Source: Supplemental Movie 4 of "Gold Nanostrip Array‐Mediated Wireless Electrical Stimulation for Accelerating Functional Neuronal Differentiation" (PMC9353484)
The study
The authors culture neural stem cells, isolated from the forebrains of E13.5 C57BL/6 mouse embryos, on an array of gold nanostrips. A magnet rotating above the culture induces electrical signals in the strips without wires. They test what this stimulation does to differentiation of the cells.

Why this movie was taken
It is part of a functional test of the differentiating cells with neurotransmitters. The cells were grown in differentiation medium on the gold nanostrip array for 5 days, with the magnet rotating at 300 rpm for 20 min a day. They were loaded with the calcium dye Fluo-4 AM (green, brighter when intracellular calcium rises) and filmed on a confocal microscope. The label ACh means acetylcholine, applied at 500 µM. Single panel; scale bar 50 µm. No clock is printed; the frame interval and the frame at which acetylcholine was added are not stated. A matching acetylcholine movie of unstimulated cells on ordinary culture plastic exists; the caption number and label point to the stimulated culture.

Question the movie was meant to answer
Does intracellular calcium change in these cells when acetylcholine is given, and if so, where and with what time course?

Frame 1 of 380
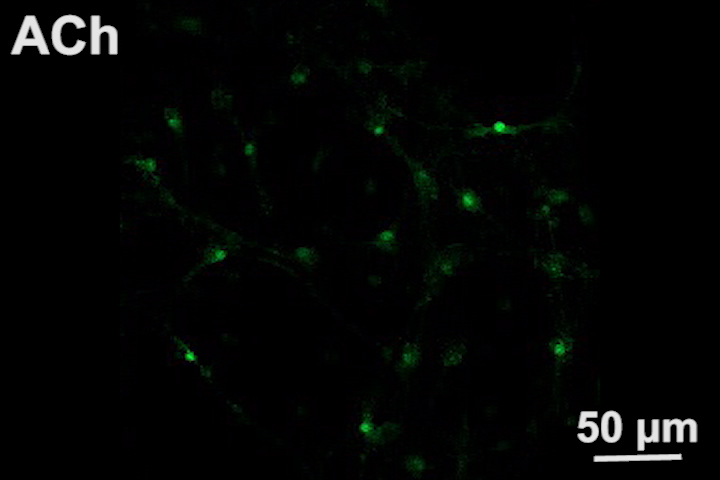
These are forebrain neural stem cells after five days of differentiation, probably a mix of young neurons, glia and remaining progenitors; Fluo-4 alone cannot tell them apart. About two dozen clear cell bodies, most roughly 10 µm across, are scattered over the field. Several extend thin processes, including a bipolar cell with a bright soma and an arm on either side, and long faint fibres run between others, which fits neuronal or radial-glia-like shapes. Between them lie a dozen or so much dimmer, mostly rounded bodies with no visible processes.

Such cells normally hold cytosolic calcium near 100 nM by pumping it out or into the endoplasmic reticulum, so opening a channel gives a large, fast signal. Acetylcholine could raise calcium in two ways: nicotinic receptors admit cations and depolarise the cell, opening voltage-gated calcium channels, while Gq-coupled muscarinic receptors release stored calcium through IP3. The experiment asks which cells have either pathway working, and how quickly calcium rises and clears.

For now the culture looks mostly at rest, with dim somata and barely visible processes, although one frame cannot exclude ongoing spontaneous activity. The few brighter somata may have higher calcium, but Fluo-4 is not ratiometric, so more dye or a thicker, rounded cell body would look the same. Each cell's later change from its own baseline will be the informative measure.

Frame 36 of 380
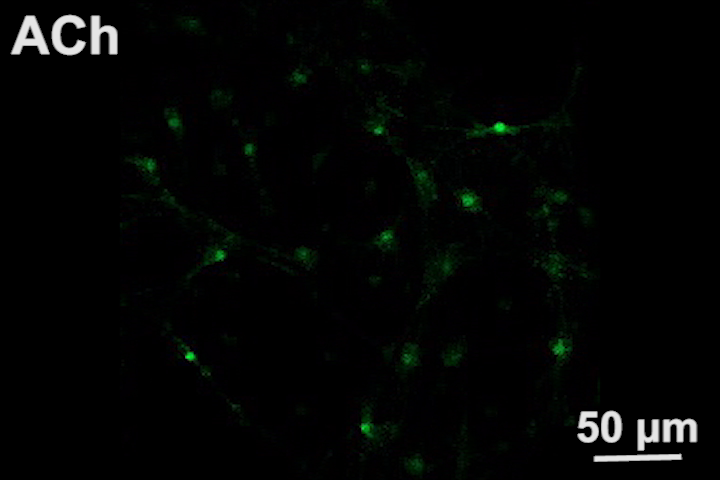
The cells are holding their cytosolic calcium steady: over these 35 frames no soma or process rises above its own starting level by more than the frame-to-frame flicker. The bipolar cell and the few other bright somata stay bright, and the dim ones stay dim. This makes a passing calcium spike an unlikely reason for the bright cells; more dye, a rounder cell body or a lastingly higher resting calcium would all fit better.

The absence of visible spontaneous transients suggests that pumps and leak are in balance and that few cells are firing, though events shorter than the sampling, or too small for this noisy signal, could be missed. The simplest reading is that acetylcholine has not yet reached the cells. Since its addition is unmarked, a lack of response so far cannot be ruled out. Either way, this stretch gives a stable baseline for judging later rises.

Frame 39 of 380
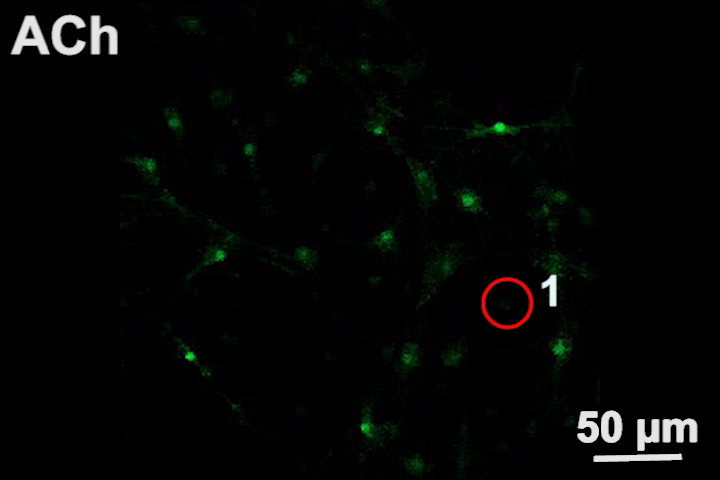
The cells give no new information on their calcium here, because the file shows each recorded image for about five frames and frames 36 and 39 fall within the same image. They were at a steady resting level in every image up to this one. What is new is the authors' marker, a circle labelled 1 around a very faint spot in the gap between brighter neighbours. The spot was already there at the first frame, so the circle selects a cell rather than reporting an event.

That spot is probably a soma with low resting calcium, little dye, or much of its volume outside the focal plane. If it is loaded and healthy, its dimness is useful: Fluo-4 binds calcium with a Kd of roughly 350 nM, so at resting calcium most of the dye is unbound and nearly dark, and a rise towards micromolar would stand out strongly. The authors probably chose this cell because it responds later, but nothing so far shows that it does.

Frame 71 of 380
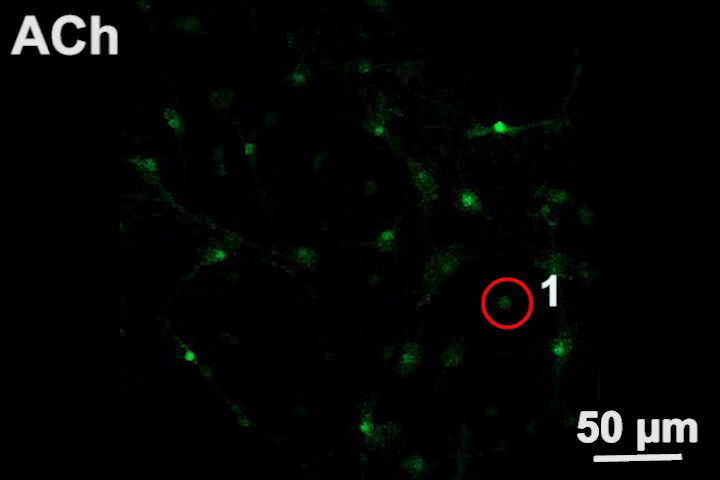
Three dim cells have raised their cytosolic calcium, and only one of them, cell 1, is marked. A small body on a long fibre at the opposite side of the field leads, brightening about sixfold within one or two images around frames 41-46. Cell 1 follows: nearly dark through frame 50, four times brighter by 51-55, at its peak around 56-65 and down to roughly three quarters of that rise now. A third, rounded cell rises with cell 1 around frames 46-55. The three lie about 150-185 µm apart, and their rises take only one or two recorded images. A few other dim cells are just beginning to brighten at frame 71.

Calcium therefore enters or is released abruptly, while removal is slow. The brighter somata hold their levels within a few per cent, so a focus shift across the field is unlikely. Rises this far apart, with unresponsive cells between them, do not look like a wave passing from cell to cell. A stimulus reaching the whole dish, such as acetylcholine, could produce them in those cells with functional receptors, but spontaneous activity remains possible because the addition is unmarked. The time course alone cannot separate nicotinic entry from muscarinic store release.

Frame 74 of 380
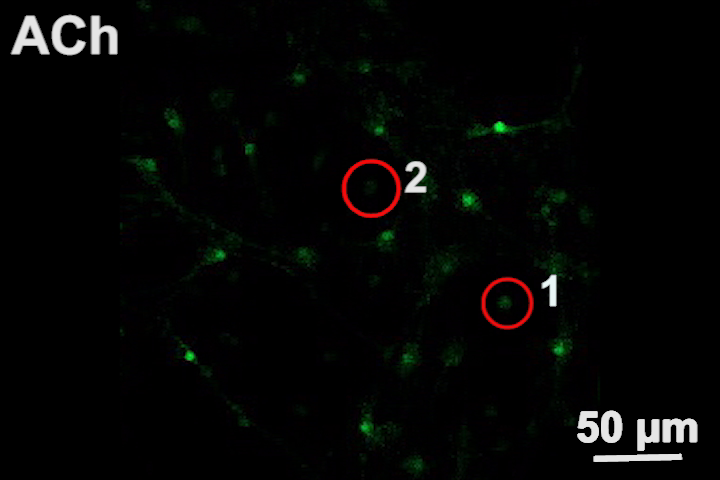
The cells cannot be judged to have changed across these three frames, because they all show the same recorded image. Compared with earlier images, cell 1 has begun to fall from its peak and holds about three quarters of its rise. The authors now circle a second cell, about 100 µm from cell 1. Its soma is still very dim but sits slightly above the level it held before frame 70, and a few other unmarked dim cells are also edging up, so a second set of responses may be starting.

Like cell 1 before its rise, cell 2 probably had low resting calcium or little dye in focus. Its lag behind cell 1 needs explaining: acetylcholine could take around ten seconds to diffuse this far in still fluid, so uneven arrival is possible, as are differences in receptor number or store-release threshold, or independent spontaneous activity. Without the frame interval and addition time, these cannot be separated.

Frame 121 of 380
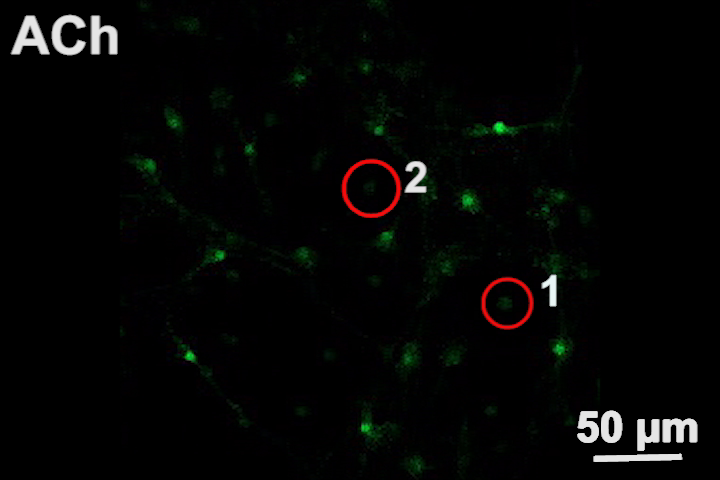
Seven dim cells raise their calcium almost together, and cell 2 is only the marked one. Their rises are half complete between about frames 72 and 80, within two or three recorded images, although they spread over more than 220 µm. With the three earlier responders this makes ten active cells, most of them rounded bodies without visible processes. The bright somata, including the bipolar cell, stay level, so bleaching or a focus shift cannot explain the changes.

The cells differ mainly in recovery. Cell 2 peaks at frames 81-90, halves by about 99 and is near baseline by 113-121, whereas the six that rose with it still hold roughly 60-100% of their peak rise at 121. Cell 1 and the other early cells decay steadily too, to about 40-60% of theirs. Cell 2 therefore clears calcium faster, or its entry and release end sooner.

Such near-simultaneous onsets fit a shared trigger, most simply acetylcholine in the bath, better than unrelated spontaneous firing or a cell-to-cell wave. Early and late responders are intermixed: one late cell lies about 30 µm from the first early one yet rises some 30 frames later. A simple diffusion front is therefore unlikely, and differing thresholds, a second addition or disturbance by the added fluid would fit better.

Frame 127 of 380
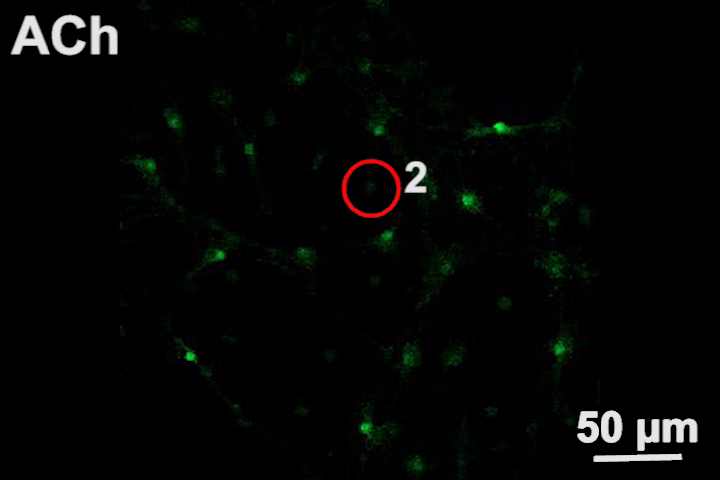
The cells only continue their slow recovery over these six frames, which span just two recorded images. Cell 1 is still well above the near-dark level it had before its rise, and cell 2 stays close to baseline with no second transient. The circle around cell 1 disappears, but that is the authors' annotation and does not mean its calcium has recovered.

Cell 1 is not holding a plateau: it has fallen smoothly from its peak to about half of the original rise over some 70 frames, and the unmarked responders are declining at a similar pace. One smooth, slow decay shared by many cells fits gradual extrusion against a fading input, such as store-operated entry tapering off after muscarinic release; one cell drifting through focus would not produce it. Cell 2's faster return is the exception. Its quiet fits an input that has ended or receptors that have desensitised, but six frames are too few to show that it can no longer respond. Some fibres look slightly clearer, but no more than flicker, so there is no sign of calcium spreading along processes.

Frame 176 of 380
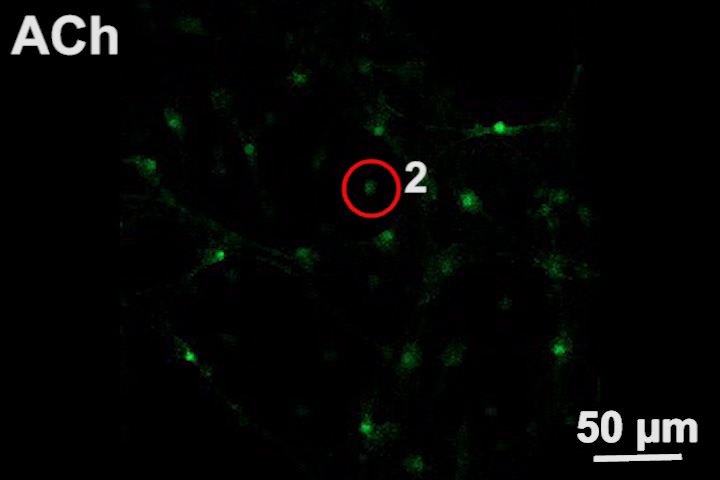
Cell 2 has raised its calcium a second time, so it was not locked in a desensitised or exhausted state. Its soma is still near-dark at frame 143, begins to brighten around 146-151, peaks near 166 and has dimmed slightly by 176. Bright somata nearby hold steady, which argues against a field-wide focus shift.

This rise takes about 16-20 frames, against about ten for the first, so calcium builds up more gradually this time. The two peaks lie about 85 frames apart. With acetylcholine still present, this would fit muscarinic signalling: IP3 empties part of the endoplasmic reticulum, pumps refill it, and release restarts. One brief nicotinic response fits less well, but slow spontaneous activity or a second application remains possible, and two peaks do not establish a rhythm.

None of the other nine responders joins in. Cell 1 has fallen to about a third of its rise, and the unmarked cells to roughly 15-55% of theirs, all still on a single slow decline. A renewed stimulus to the whole dish would be expected to lift more than one cell, so this second event probably comes from cell 2's own machinery.

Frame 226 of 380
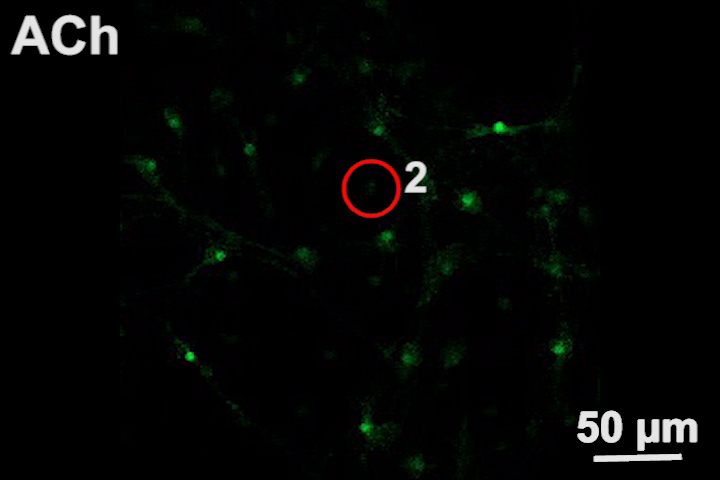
Cell 2 has cleared its second calcium load and is back at rest. Its soma is still clearly lit at frame 184, fading by 193, near-dark by 201, and stays that way through 226, so recovery from the peak near 166 takes 30-40 frames, much like the first. Nearby bright somata hold steady, which again argues against bleaching or a field-wide focus shift.

The two rises differed in speed but the falls were similar. This suggests that entry or release varied, while the cell's clearance, probably by plasma-membrane and endoplasmic-reticulum pumps and exchangers, worked about equally well each time. Repeated full recovery also speaks against calcium overload or membrane damage.

The other nine responders keep declining without a second rise. Cell 1 and the unmarked dim cells retain roughly 10-35% of their rises by frame 226, so cell 2 has completed two whole transients while they finish one. No third rise appears in cell 2, but only about 60 frames have passed since the second peak, less than the earlier gap, so this does not yet test whether it oscillates.

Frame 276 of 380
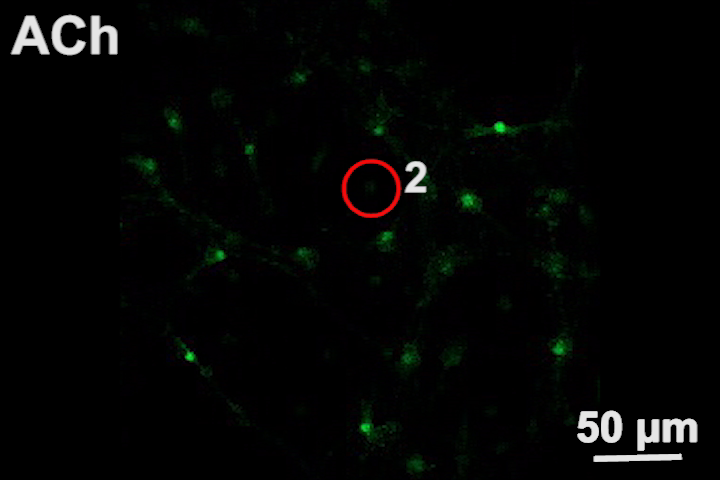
Cell 2 stays at resting calcium throughout these 50 frames. Its soma remains near-dark, with only flicker, and no third transient appears. About 110 frames have now passed since its peak near 166, longer than the 85 frames between its first two peaks, so a regular oscillation with that period is unlikely. Two irregular releases, or a response that is running down, fit better.

If acetylcholine is still present, this silence could mean that muscarinic receptors have desensitised or that IP3 has fallen below the threshold for store release. Breakdown or washout of acetylcholine would look the same, as would a long pause in spontaneous activity. A poorly refilled store is also possible, though calcium clearance looked normal after both earlier rises.

The other responders finish their recovery: cell 1 and most unmarked dim cells come down to within about 15% of their rise above baseline, without a new transient. Recovery this complete in so many cells fits a stimulus whose effect has ended, and shows that they removed their calcium load. The bipolar cell and other bright somata hold their levels, as they have throughout.

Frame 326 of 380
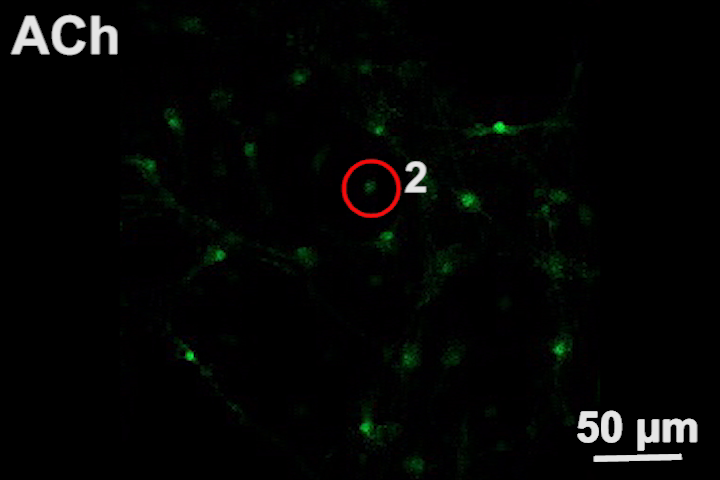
Cell 2 is raising its calcium a third time. Its soma stays near-dark through frame 293, is perhaps faintly brighter at 301, clearly so by 309, brightest of the frames examined at 318, and still raised at 326. The climb takes roughly 17-25 frames, resembling the gradual second rise more than the abrupt first. Neighbouring somata hold steady, so a field-wide focus shift is unlikely.

The earlier suggestion that the response was running down now looks wrong: the cell was pausing and could still respond. The peaks are about 86 and then 150 frames apart, which argues against a fixed rhythm. If acetylcholine remains, sustained low IP3 with slow store refilling could trigger such irregular releases. Slow build-up fits muscarinic release better than a brief nicotinic response, but spontaneous activity or another application is equally open.

Cell 1 remains dim without a new transient, and no neighbour joins in, so cell 2's calcium signal still shows no sign of spreading.

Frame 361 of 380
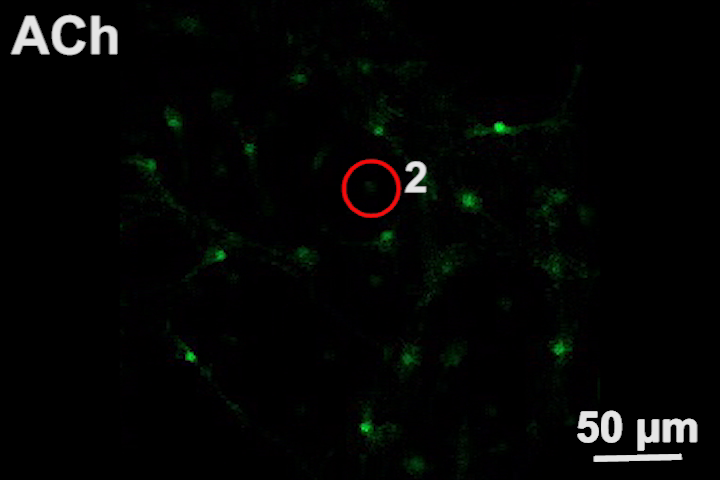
Cell 2 has now cleared its third calcium load. Its soma is already fading at frame 332, dimmer at 338 and only faintly visible from about 343-349, ending near its dark baseline at 361. Recovery from the peak near 318 therefore takes roughly 30 frames or slightly more, much like the first two. Neighbouring somata keep their levels, so bleaching or a focus shift is unlikely.

Three similar falls after rises of differing speed strengthen the view that clearance is stable and that the trigger is what varies. Dye buffering probably also slows each fall, so this is not a pure measure of pump speed. If acetylcholine is still present and release is muscarinic, high calcium could close IP3 receptors, or the store could run low, ending each event without removal of the agonist. Spontaneous activity remains equally possible.

No other soma shows a clear transient, so this event also ends without visible spread.

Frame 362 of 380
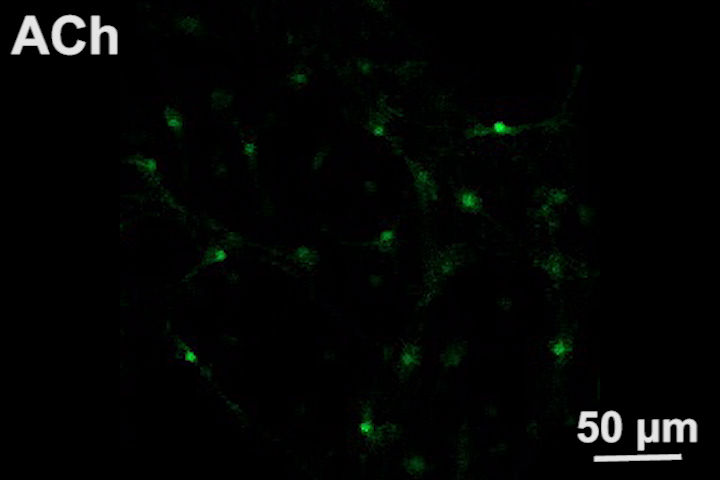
The cells cannot show any calcium change in this single-frame step, because both frames show the same recorded image. What changes is that the authors' circle and label come off. They uncover the elongated cell about 30 µm from cell 2, which has not suddenly responded: the label covered most of it, and it is about as bright now as it was before the label appeared, so it carries no lasting calcium change.

A passing rise in this cell, one of cell 2's nearest, could have gone unseen, because most of its soma was hidden while cell 2 was marked. Spread by gap junctions or released ATP, both known in neural progenitors and glia, therefore remains untested at this site. Elsewhere, several distant dim cells rose with cell 2's first transient but none with its second or third, which argues against calcium spreading outwards from cell 2. The removed circle says nothing about whether cell 2 can respond again.

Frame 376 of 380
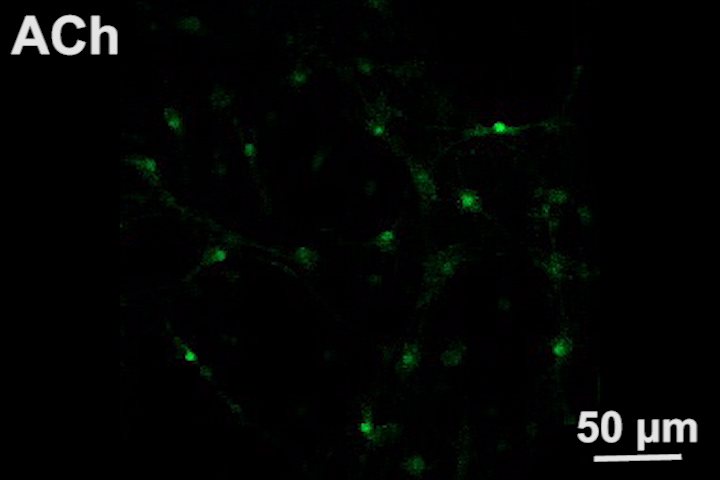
The cells stay at resting calcium over these 14 frames: no soma, bright or dim, departs from its own level by more than flicker. Cell 2 starts no fourth rise, but only about 58 frames have passed since its last peak, less than either earlier gap (86 and 150), so this silence does not show that its responses have ended. The elongated neighbour, now uncovered, is steady too, but with cell 2 quiet this cannot test whether calcium spreads between them.

Some fine processes are easier to see, including a faint curved one between the bipolar cell and the elongated cell below it. They appear without any rise in the somata and vary between frames, so noise or a slight focus change is likelier than calcium entering neurites. They hint that the cells may be in contact, but show nothing about working synapses.

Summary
Five-day differentiating forebrain cells keep resting calcium low by pumping it out or into stores, so channel opening or store release makes Fluo-4 brighten. The bright somata, including the bipolar cell, held steady within a few per cent throughout. At least ten dim cells, most of them rounded and without visible processes, responded, although the authors marked only two. Three, including cell 1, rose abruptly around frames 41-55. Seven, including cell 2, rose almost together around frames 71-85, across more than 220 µm. Nine of the ten then decayed slowly and smoothly, with time constants of roughly 70-130 frames, and were at or near baseline by the end. Cell 2 was different: it recovered within 30-40 frames and fired twice more, peaking near 83, 166 and 320, with slower second and third rises but similar falls. Near-simultaneous onsets fit a shared trigger such as bath acetylcholine; cell 2's later rises, which no other cell joined, probably came from its own machinery. Full recovery suggests working calcium removal, not membrane damage. Receptors and cell types were not identified.

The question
The movie answers this largely for where and partly for time course. Calcium rises in the somata of at least ten dim cells, in two groups of onsets, while the bright cells and visible processes show no convincing rise. The rise takes one to three recorded images; the fall is slow in nine cells and faster in cell 2. Steady bright cells argue against bleaching or a field-wide focus shift. Each recorded image is shown for five frames, so the file holds 76 images, and faster events would be missed. The addition time and image interval are unknown, so latency and durations in seconds cannot be measured. The paper's other acetylcholine movie, presumably the unstimulated culture, shows gradual brightening, clearest in a circled cluster where one soma roughly doubles over more than ten images, and no comparable group of abrupt rises. This is one differently scaled field of different-looking cells, so it does not establish that electrical stimulation enabled the response. Without a vehicle control, neither fluid disturbance nor spontaneous activity is fully excluded.

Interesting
1. Cell 2 repeats while nine cells respond once. Continued muscarinic IP3 release with store refilling could explain this; in human oligodendrocyte progenitors muscarinic agonists give oscillations lasting many minutes, while several other ligands give mostly single short responses (PMC9007940). I am confident of the repeats, unsure of the mechanism. Test with atropine, mecamylamine, store depletion and calcium-free medium, using timed addition.

2. Responses start in two groups about 30 frames apart, with early and late cells intermixed. Different receptors or thresholds, two additions, or a mechanical effect of adding fluid could explain this. Nicotinic entry is plausible, since nicotine raises calcium in mouse neocortical progenitors (PMC3464277). Confidence in the timing is high, in the cause low. Test with perfusion carrying a tracer dye, and vehicle alone.

3. All clear responders started dim, while bright cells stayed steady. The dim, rounded cells may be progenitors or another cell type with functional receptors. Bright cells may lack receptors, hold dye in compartments, or have dye near saturation, and small fractional changes would be lost in their noise. Test with ionomycin to find each cell's maximum, then stain the same cells for neuronal, glial and progenitor markers.

